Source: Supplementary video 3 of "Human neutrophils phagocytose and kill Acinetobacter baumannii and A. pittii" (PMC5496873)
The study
The authors isolate neutrophils from the blood of healthy human volunteers, place them on glass or plastic, and use live imaging, immunofluorescence and electron microscopy to study how they interact with the bacteria Acinetobacter baumannii and A. pittii.

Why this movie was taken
It shows untreated neutrophils, with no bacteria added according to the caption, as part of the description of the cells' shape and behaviour. It is a single-panel, greyscale transmitted-light time-lapse; no fluorescent marker is evident in the frames. The round cell bodies are the neutrophils. The paper does not identify the large blurred rings. Live imaging in the study used a 20-40x objective and a CO2 incubator; other time-lapses in the paper were taken every 1.5 or 2 min, but the interval for this movie is not stated. The file has 53 frames, with no printed clock or scale bar.

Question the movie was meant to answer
What do untreated neutrophils look like and do over time on the culture surface, including their outline and any contact with their surroundings?

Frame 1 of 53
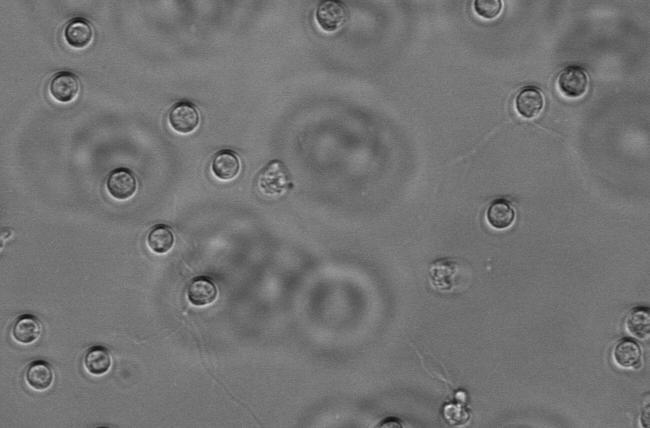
These are human blood neutrophils, short-lived phagocytes that patrol as round, non-adherent cells packed with granules around a lobed nucleus. On meeting an adhesive surface or a stimulus, they typically engage β2 integrins, polymerise actin at one side, flatten and crawl. With no bacteria added, the movie asks how much of this they do on the culture surface alone, giving a baseline for the infected cells.

Most neutrophils here look little activated: they are near-spherical, smooth-edged and mostly separate, with granular interiors and no obvious lamellipodium, so cortical tension is probably still holding them round. The population is already mixed, though. One central cell has a flatter, pear-shaped, coarsely textured body, and another, right of centre, has a granular mass beside a pale, thin zone. They could be spreading on the surface or losing integrity; one frame cannot decide. A shrunken, blebbed body near the lower edge may be a dying cell.

Several cells, the blebbed body among them, are associated with very fine strands several cell diameters long. The authors' caption calls such extensions large filopodia. Living neutrophils are known to form filopodium-like cytonemes more than ten cell diameters long (PMC7014225), whereas tethers pulled from rolling neutrophils reach roughly 20-30 µm (PMC8230032, PMC4928115). Extracellular DNA is also possible; without a label, composition stays open. Whether any cell crawls or pulls on the strands needs later frames.

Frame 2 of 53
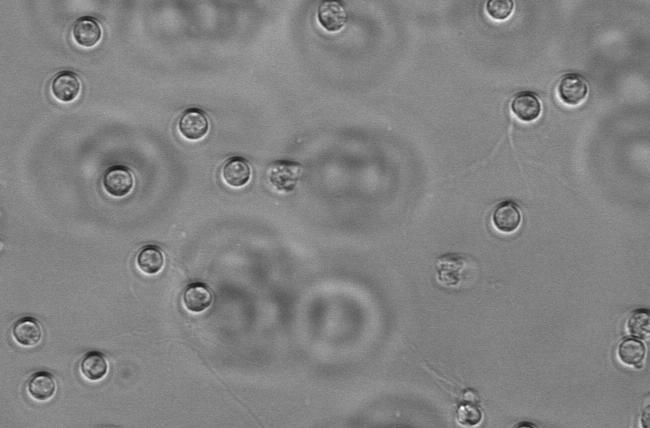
The round neutrophils are still unpolarised but not fixed in place. Several shift by up to most of a cell diameter, in different directions, while others barely move, so this is not simple stage drift. None shows a clear leading edge or trailing uropod, so loose attachment, fluid motion or pulling by strands explains the shifts at least as well as crawling.

The central irregular neutrophil is the exception: its pear-shaped body becomes broad and flat on one side. Such reshaping probably reflects actin-driven contraction and protrusion, which favours a living, active cell over a collapsing one, though tumbling could contribute. The cell with the pale zone keeps that lopsided layout, its granular mass now squarer, so its fate stays open.

Below the upper-right pair, the strands at one cell now converge beneath it rather than splaying widely. They are therefore flexible and probably attached to it. The blebbed body shifts sideways and now looks rounder and granular, which weakens my reading of it as dying.

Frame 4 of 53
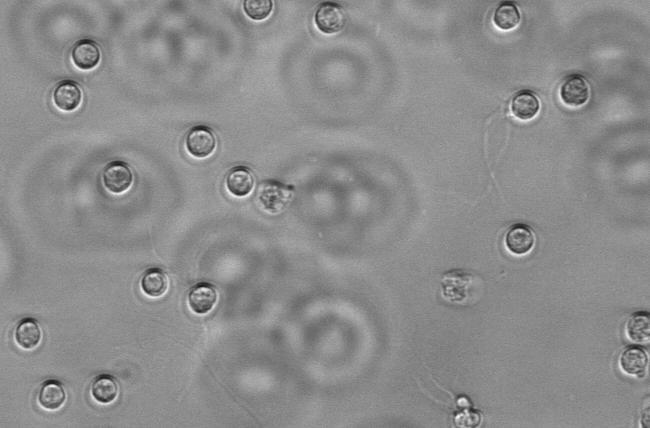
Most round neutrophils are still loosely attached and are probably being carried rather than crawling. Many shift the same way, toward the lower edge, by up to most of a diameter, with no leading edge or uropod, while others hardly move. This suggests gentle flow acting on cells with unequal adhesion. Two of the cells with conspicuous strands stay nearly in place, perhaps anchored by them, but one with a faint strand above it moves, so strands do not guarantee anchorage.

On the stationary upper-right cell, the strands splay, then bow to one side as their attachment shifts around the cell edge. This fits flexible fibres on a rotating cell. A round cell nearer the right edge shows a short appendage at one side for a single frame, which rotation could also bring into and out of view.

The central irregular neutrophil comes to lie against its round neighbour while its outline keeps changing. The cell with the pale zone travels with the drifting cells, which argues against a firmly spread lamella. The blebbed body is again lobed, with a bright satellite, reviving the possibility of cell death.

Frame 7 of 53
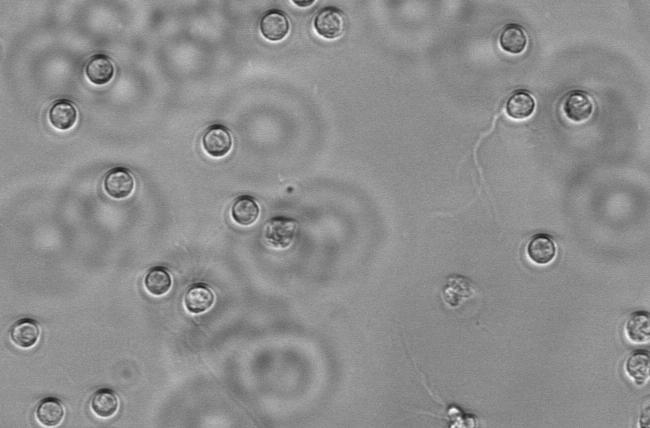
The untreated neutrophils remain mostly round and weakly attached, riding a gentle flow rather than crawling. Many again shift toward the lower edge without polarising, one slides sideways, and a few, including the close pair at left of centre, hold firm. The large blurred rings travel too, faster, toward the lower edge and to one side; they are probably cells suspended above the focal plane, which would fit moving fluid.

The central irregular neutrophil drifts off with its round neighbour. A small dark speck that had touched its edge stays behind in place, so the speck is not part of the cell and probably lies on the surface.

At the anchored upper-right cell, the two strands come together into one thicker, kinked cord that still branches farther out. This suggests flexible, sticky fibres bundling, which long filopodium-like protrusions, tethers or DNA could all do.

The pale-zone cell stays nearly in place. Its clear area persists as a faint, smooth-edged bulge but swings from beside the granular mass to partly below it. That fits a cell turning slowly, carrying one fixed membrane bulge, better than retraction or loss of integrity.

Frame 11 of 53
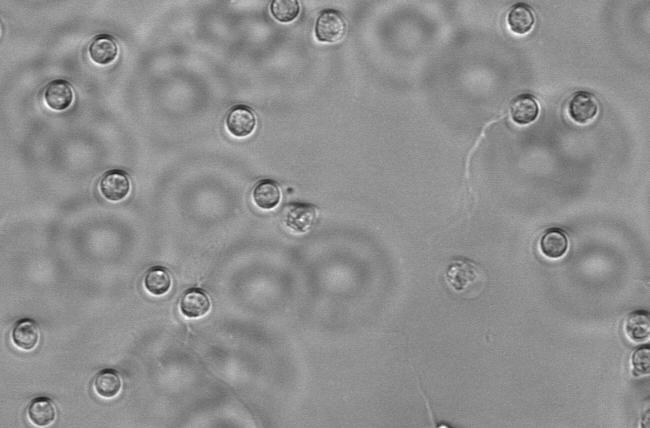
The round neutrophils are still passive passengers, but loosely held cells now sway back and forth. Several at the upper left and top edge move up, down or stall, then move up again without forming a leading edge, and their net travel mostly opposes the earlier drift. The suspended cells seen as blurred rings do not reverse; they keep travelling toward the lower edge. The main current above is therefore steady, and a local disturbance near the surface probably moves the loose cells; either way this is not chemotactic crawling. The strand-bearing cells again barely shift, as do some cells without visible strands, so local adhesion must vary.

The irregular neutrophil moves with its round neighbour by nearly the same distance, suggesting contact or a shared current.

The pale-zone cell keeps its smooth-edged clear bulge on the lower side of its granules, so it is neither retracting nor losing this membrane. One cell at the top edge stays put and becomes coarser and slightly angular, perhaps beginning to spread.

The upper-right cord bunches further, with fewer visible outer branches, as expected of flexible fibres. The blebbed body mostly leaves view, so its fate stays unresolved.

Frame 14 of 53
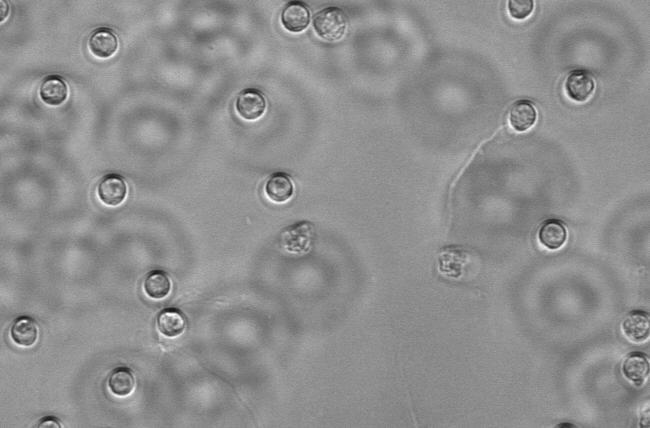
The round neutrophils still sway near the surface: many move toward the lower edge, then swing back, without polarising, while the suspended cells keep going one way. Against that motion, firmer attachment stands out. The central irregular neutrophil shifts once, then holds position with a changing outline while its round neighbour moves away, so their earlier joint travel was probably a shared current rather than contact. The coarse cell at the top edge also holds, with a broad, weakly haloed body that fits flattening, as its swaying neighbour comes to lie against it.

The pale-zone cell keeps its clear area throughout, but the bulge changes side, from below the granules to beside them. Rotation is therefore my preferred reading. The upper-right cord later hangs close to this cell and both shift the same way, so they may be linked.

I said strand-bearing cells barely shift, but the lower-left one moves by about a diameter, its upper strands trailing behind, so these fibres are flexible tethers at best. The round cell nearer the right edge briefly shows a short appendage again, now on its lower side, as a turning cell would.

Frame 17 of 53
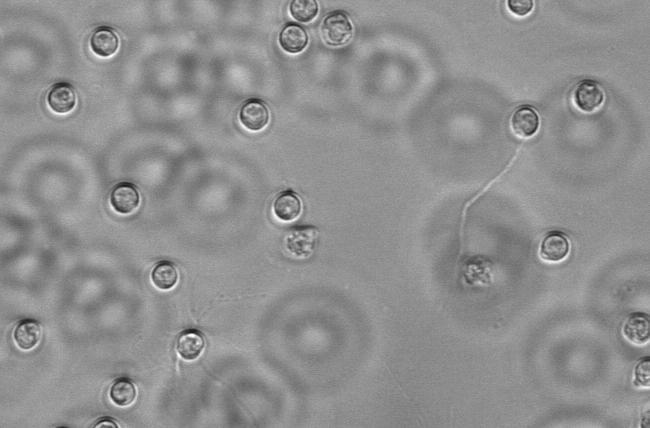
The round neutrophils remain unpolarised passengers: most move toward the lower edge, swing back, then move that way again with an added sideways drift, which still fits moving fluid rather than crawling. The central irregular neutrophil resists this sway. It holds its place as its outline turns from ragged to square, and its round neighbour is carried up against it, so the irregular cell is probably the more firmly attached.

The link between the upper-right cord and the pale-zone cell looks stronger. The granular mass and the cord's lower end shift sideways together, while the round cell at the other end barely moves. The pale-zone cell's clear bulge moves to the underside of the granular mass, then is hard to see where a blurred ring overlaps it; continued rotation explains this without collapse.

The lower-left strand-bearing cell moves steadily away from its round neighbour instead of swinging back. Its fine fibres trail and rearrange around it, so they yield without holding it. The coarse top-edge cell regains a sharper rim, weakening my reading that it was flattening.

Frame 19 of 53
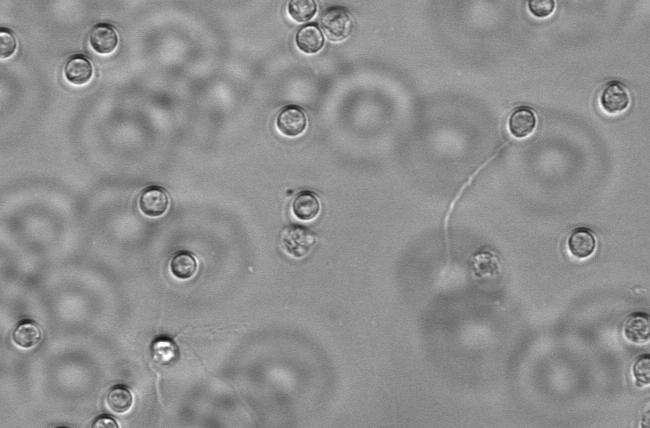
The fluid around these neutrophils appears to be circulating in layers. Most round cells near the surface slide one way without polarising, while the blurred rings slide the opposite way. That fits convection, with suspended cells carried in a return current above the focal plane, and strengthens the case against crawling.

The irregular neutrophil and the coarse top-edge cell hold firm as round cells are swept past or against them, so they remain the better attached. The irregular cell's edge also becomes more lobed.

I overstated the link between the upper-right cord and the pale-zone cell: the cord's lower end now swings away from the granular mass. It ends at the bright centre of a blurred ring in both later frames, so it may instead run up to a suspended cell, though overlap could mislead.

The lower-left strand-bearing cell moves against its in-focus neighbours, with the upper current, and turns glaring with a dark cap. Its strands, possibly caught in that current, may be pulling it out of the focal plane.

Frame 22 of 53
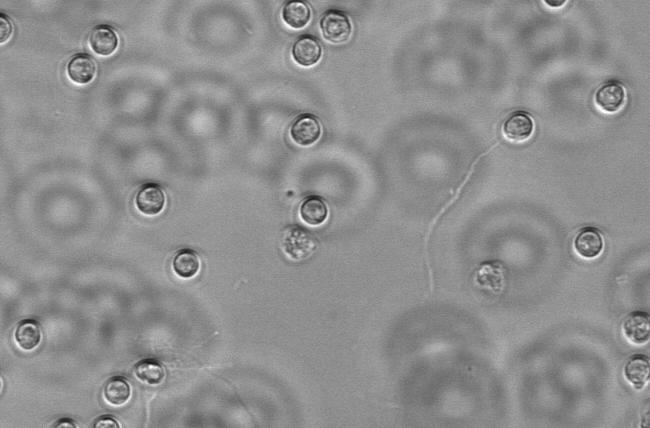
Flow above the surface is still carrying the suspended cells, while the neutrophils at the surface feel little of it. The blurred rings travel steadily toward the lower edge, but most round cells shift slightly in mixed directions and stay unpolarised. The fibres seem to feel the upper flow: the free part of the upper-right cord swings the same way as the rings.

The lower-left neutrophil, strands still attached, also moves with that current while its nearest neighbour shifts against it. It loses its glare and becomes oval with a sharply outlined interior. This may be tilting or drag-induced deformation, so sustained lifting out of focus now looks less likely.

The ring moves well beyond the cord's visible end, weakening my suggestion that it was a suspended cell at the cord's tip. The pale-zone cell stays a compact, coarse cluster, with its clear bulge just detectable as a thin rim along the underside. Slow turning therefore still explains its changing look, and nothing here requires collapse. The irregular neutrophil holds position but rounds up; the coarse top-edge cell also holds as its round neighbours separate from it, suggesting their contact was passive.

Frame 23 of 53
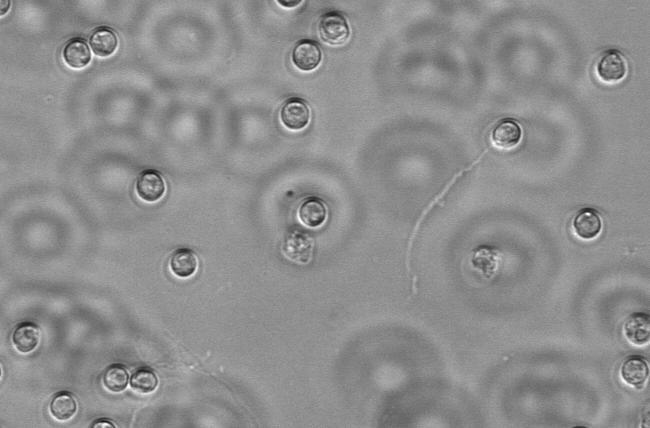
The two strand-bearing neutrophils are probably being towed by their fibres. Loose round cells near the surface mostly shift toward the upper edge without polarising, and others stay almost still. Both strand-bearing cells instead move down and sideways, roughly with the suspended cells seen as blurred rings. The upper-right cord sweeps sideways along its whole length with its cell, as expected if long flexible fibres reach into the faster upper current and add drag. The lower-left cell is round again, so its oval shape was transient, whether from tilting or strain. Its new contact with a round neighbour, like that of the upper-left pair, looks passive.

The irregular neutrophil stays put but changes from rounded to angular, with straight sides. Repeated reshaping in place suggests a living, attached cell with an active cortex, though its neighbour may also push on it. The pale-zone cell, now darker and lobed, drifts with the surface cells and against the cord, further weakening both a link to the cord and firm spreading. Its clear bulge shows distinctly again, now toward the lower left, having continued round the granular mass in the same direction as before.

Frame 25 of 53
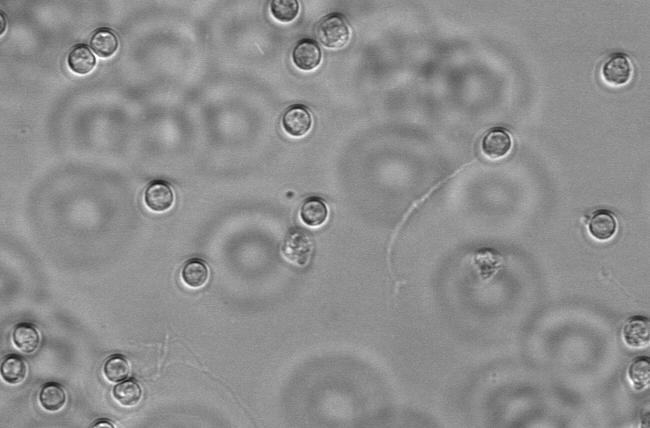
The surface neutrophils still behave as loosely held passengers, while the two strand-bearing cells again move with the upper current. Several free round cells slide down and sideways without polarising, whereas the upper-right strand-bearing cell goes sideways the opposite way, with the blurred rings, as its cord shifts alongside. This strengthens the towing idea.

The lower-left strand-bearing neutrophil swings around the edge of its round neighbour while keeping contact. That suggests a weak, pivoting adhesion, though simple obstruction is possible. Its fibres spread into a visible branched, bent array, which fits a flexible meshwork better than one tether; whether they contain DNA remains unknown.

The irregular neutrophil stays anchored as its lower side tapers to a blunt point, consistent with continued cortical remodelling. The pale-zone cell's granules form a coarse wedge, with a faint crescent of clear area beside it that a blurred ring then covers. A round cell toward the right edge shows a small granular knob. It has carried short appendages on other sides before, so this is more likely a bleb or attached material on a turning cell than a new outgrowth.

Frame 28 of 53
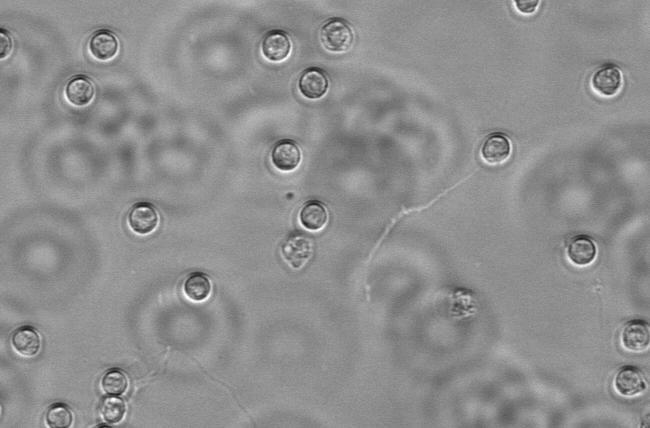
The loosely held neutrophils are again carried by changing flow, not crawling. A few first edge upward, then many slide toward the lower edge, some by about a diameter, and this time the suspended cells seen as blurred rings move the same general way. None polarises. The upper-left pair drifts apart, so its contact left no lasting bond.

The upper-right strand-bearing cell hardly moves while its cord's free part swings sideways with the rings and then bends at a thick node. Drag on the fibre therefore does not always tow the cell, which weakens my towing idea; surface adhesion probably resists it here. At lower left, the two cells part slightly and meet again, so passive obstruction now looks more likely than a pivoting adhesion.

The irregular neutrophil keeps its place and angular, tapered form. The pale-zone cell drifts as a coarse mass, and overlapping rings mostly hide its clear area, so its state cannot be judged here. The right-hand cell's knob disappears, returns and fades, which again favours a turning cell carrying a short appendage or a transient bleb.

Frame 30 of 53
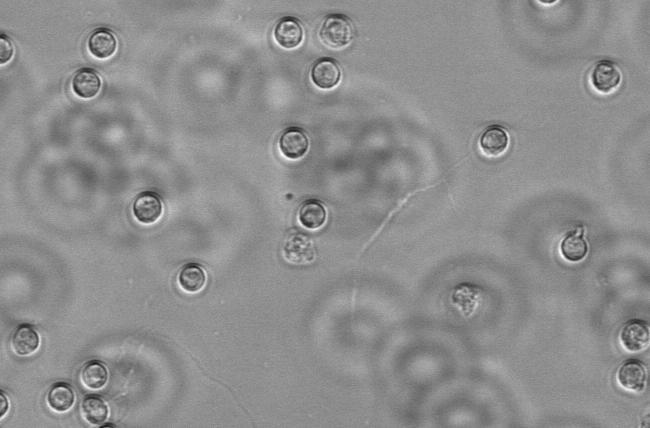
One untreated neutrophil makes the interval's clearest shape change: toward the right edge, a smooth round cell shows a narrow-necked projection on its upper side within a single frame step, as its body slips slightly the other way. This is the cell that recently carried a small knob on one side, so rotation may have brought an existing bleb or attached material to the top; a membrane tether pulled from a local attachment is also possible. The abrupt appearance fits all of these better than gradual polarisation.

Most other round cells edge upward unpolarised, while many suspended cells above them travel down and sideways, again suggesting layered flow. The lower-left strand-bearing cell and its round neighbour both slide sideways with that upper current, unlike the nearest cell beside them. Fibres now reach toward both, so shared entanglement may link them, and passive obstruction alone looks less sufficient. The far fibre stays almost in place, perhaps held at the surface.

The upper-right cord unbends and shows a separate side branch, supporting a loose bundle. The anchored irregular neutrophil withdraws its pointed end and broadens, consistent with continued cortical remodelling. The pale-zone cell's clear bulge reappears beside its coarse wedge, on the side facing the irregular cell, so it has kept turning.

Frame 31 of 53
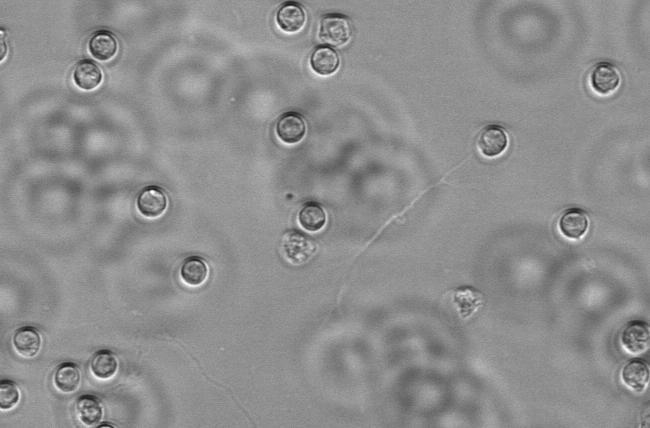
The right-hand neutrophil loses its upper projection within one frame step, and its body becomes smooth and round with only a tiny bright point on its lower edge. It moves up by about nine-tenths of a diameter, to near where the projection's tip had been. Elastic recoil along an anchored membrane tether could do this, but several free round cells move the same way by about half to four-fifths of a diameter, so shared flow with rotation of the appendage explains it at least as well.

The coarse top-edge cell holds its position and turns distinctly square as a round neighbour is carried against it. This supports an attached cell remodelling its cortex, perhaps with some deformation by contact.

The upper-right cord straightens and becomes traceable farther while its cell barely moves, as expected of a flexible fibre drawn out by flow on an anchored cell. At lower left, the touching pair separates as the upper cell rises and the lower one stays, weakening my suggestion of shared entanglement; the far fibre stays fixed. The pale-zone cell remains a coarse wedge with its faint clear bulge still on the side facing the irregular cell.

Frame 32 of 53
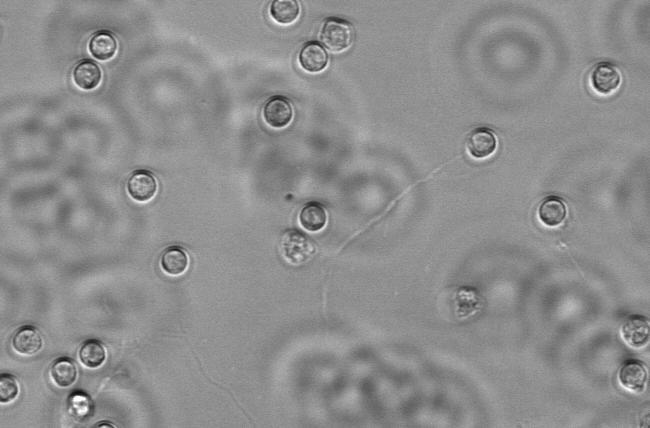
Flow near the surface now carries the loose neutrophils toward the upper left, still unpolarised, while the upper-left pair and the irregular cell with its round neighbour hold almost still. Adhesion therefore differs even among smooth, round cells. Many suspended cells share the sideways motion but also move toward the lower edge, still consistent with layered flow.

A fine fibre with a small granular node lies behind a round neutrophil toward the right edge, opposite to its direction of travel. The node and fibre were faintly visible before and move roughly with the cell, but a clear gap separates the node from it. They may be attached by a part too fine to see, or be carried by the same current; newly released material is unlikely.

The upper-right cell shifts sideways with its cord, which forms a sharp bend with a hanging tail, again fitting flexible fibre. At lower left, one cell turns glaring again as branched fibres reappear beside it; tilting or lifting by drag is likely, though a sudden internal change remains possible.

The pale-zone cell's clear bulge is more distinct, still on the side facing the irregular cell, which fits a lasting swollen membrane rather than collapse.

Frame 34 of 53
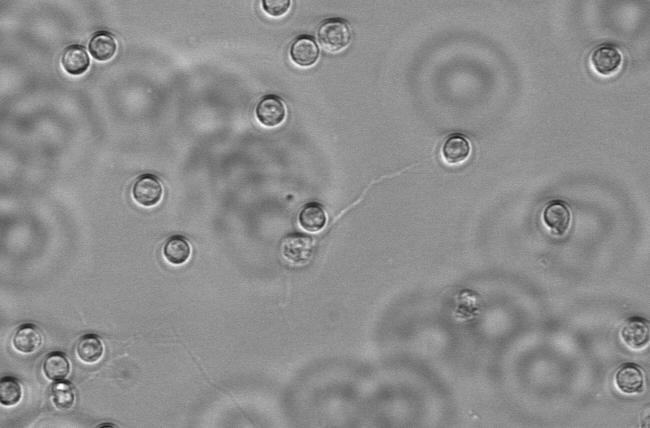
The upper-right neutrophil and its cord now move together with the upper current. The cell slides sideways by most of a diameter or more, the same way as the suspended cells, while loose neutrophils nearer the surface shift little or edge in other directions. This revives the towing idea, with adhesion only sometimes strong enough to resist. The cord is swept up to the irregular neutrophil and its round neighbour, and its tail reappears beyond them, so it may be snagging, though it could simply pass above.

The right-hand neutrophil gains a granular appendage on its lower edge and becomes teardrop-shaped with a knob at that end. The separate node stays well clear of it, so the two are different structures and no tether is seen shortening between them. A bleb, a short protrusion or the cell's earlier appendage turned back into view would each fit.

In the upper-left pair, one cell pivots around its stationary partner while keeping contact. The coarse top-edge cell rounds up again, so its square shape was reversible, as was the lower-left cell's strongest glare. The irregular cell squares off in place. The pale-zone cell's clear margin is again indistinct, partly beneath a blurred ring.

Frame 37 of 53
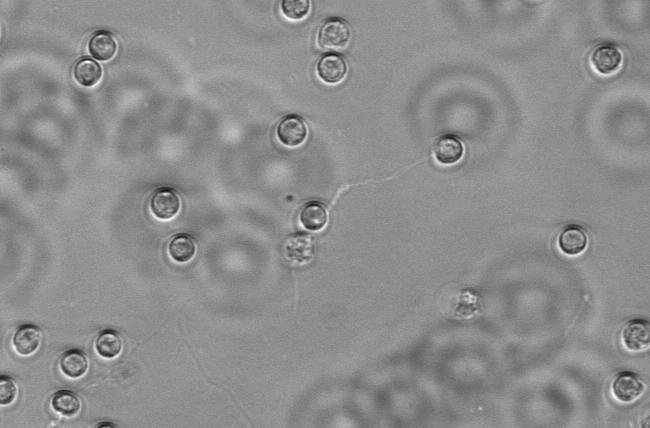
The untreated neutrophils remain passive: several loose cells drift toward the lower right without polarising, while suspended cells above move down and slightly to the left, so layered flow still explains the travel. Contact redirects it. At the top edge, a round cell swings around the anchored coarse cell to lie beneath it, and the upper-left cell keeps rolling around its stationary partner.

The upper-right cord now looks snagged. Its neutrophil slips slightly closer, and the cord slackens into a sharp kink beside the irregular cell's neighbour, while its lower end and the tail beyond hardly move. The irregular cell tapers toward that neighbour, then squares off again, consistent with a live cortex.

The right-hand cell's knob passes from its lower edge to its side and disappears, favouring rotation. The free node remains well below it, independent of the knob. The pale-zone cell's balloon-like clear area becomes traceable again, still facing the irregular cell but creeping toward the upper edge. This fits swollen membrane carried by slow turning, seen poorly only while a ring overlaps it. The lower-left contact separates again.

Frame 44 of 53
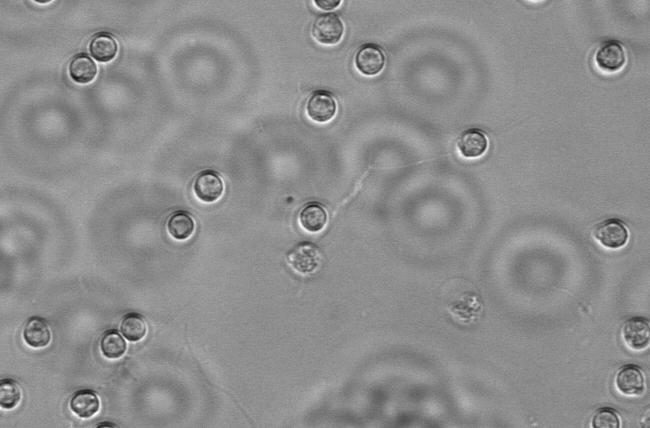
Loose neutrophils near the surface drift up and sideways without polarising while the suspended cells sink the opposite way, so layered flow still accounts for their travel. The upper-right strand-bearing cell now goes with the surface cells and then stalls. That weakens towing by the upper current here. Its cord's lower end stays beside the irregular cell's neighbour while the kink shifts along it, strengthening the case for a snag.

The right-hand neutrophil briefly elongates with a lobe on one side, is round a frame later, then shows a small knob that passes from its lower edge to the opposite side. This fits a bleb or short tether on a rotating cell better than a stable uropod.

The irregular neutrophil broadens into a sharper polygon and slips off its stationary neighbour in the last step, so its anchorage is not permanent. The pale-zone cell keeps its balloon-like clear area, but its granular mass looks looser and fainter, which favours damage, though tilting remains possible. The lower-left strand-bearing cell's strong glare is again reversible, while two neighbours meet and travel together.

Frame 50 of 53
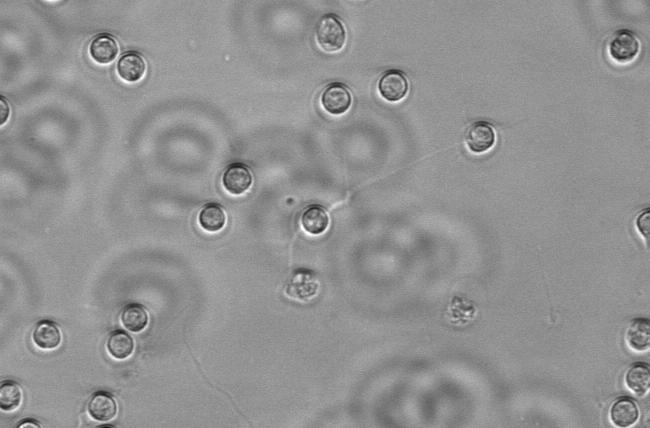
The irregular neutrophil slips steadily away from its round neighbour, by about a diameter, while that neighbour stays put, so my earlier view that the irregular cell was the better attached no longer holds. As the gap opens, a fine strand appears in it, emerging from behind the neighbour. It is probably the snagged cord's tail, seen beyond the irregular cell before the two separated; it ends near that cell, but whether it is attached is unclear. On the neighbour's other side the kink drops and the cord pulls nearly straight toward the upper-right cell. The upper current pulling on the fibre, or a brief pull from the irregular cell, could explain this. The irregular cell's outline becomes ragged with a dark cap, which could be tilting, remodelling or damage.

The pale-zone cell keeps its clear area, now toward the upper edge, until the last step, then shows only a coarse cluster. A small change of focus or tilt could hide so faint a bulge, as overlap did before; membrane rupture is possible but one frame cannot show it.

Loose cells mostly drift sideways unpolarised. The right-hand cell ends teardrop-shaped with a tapered tail, more consistent with its recurrent appendage or a tether than a uropod, while the upper-left pair separates and meets again, confirming weak contact.

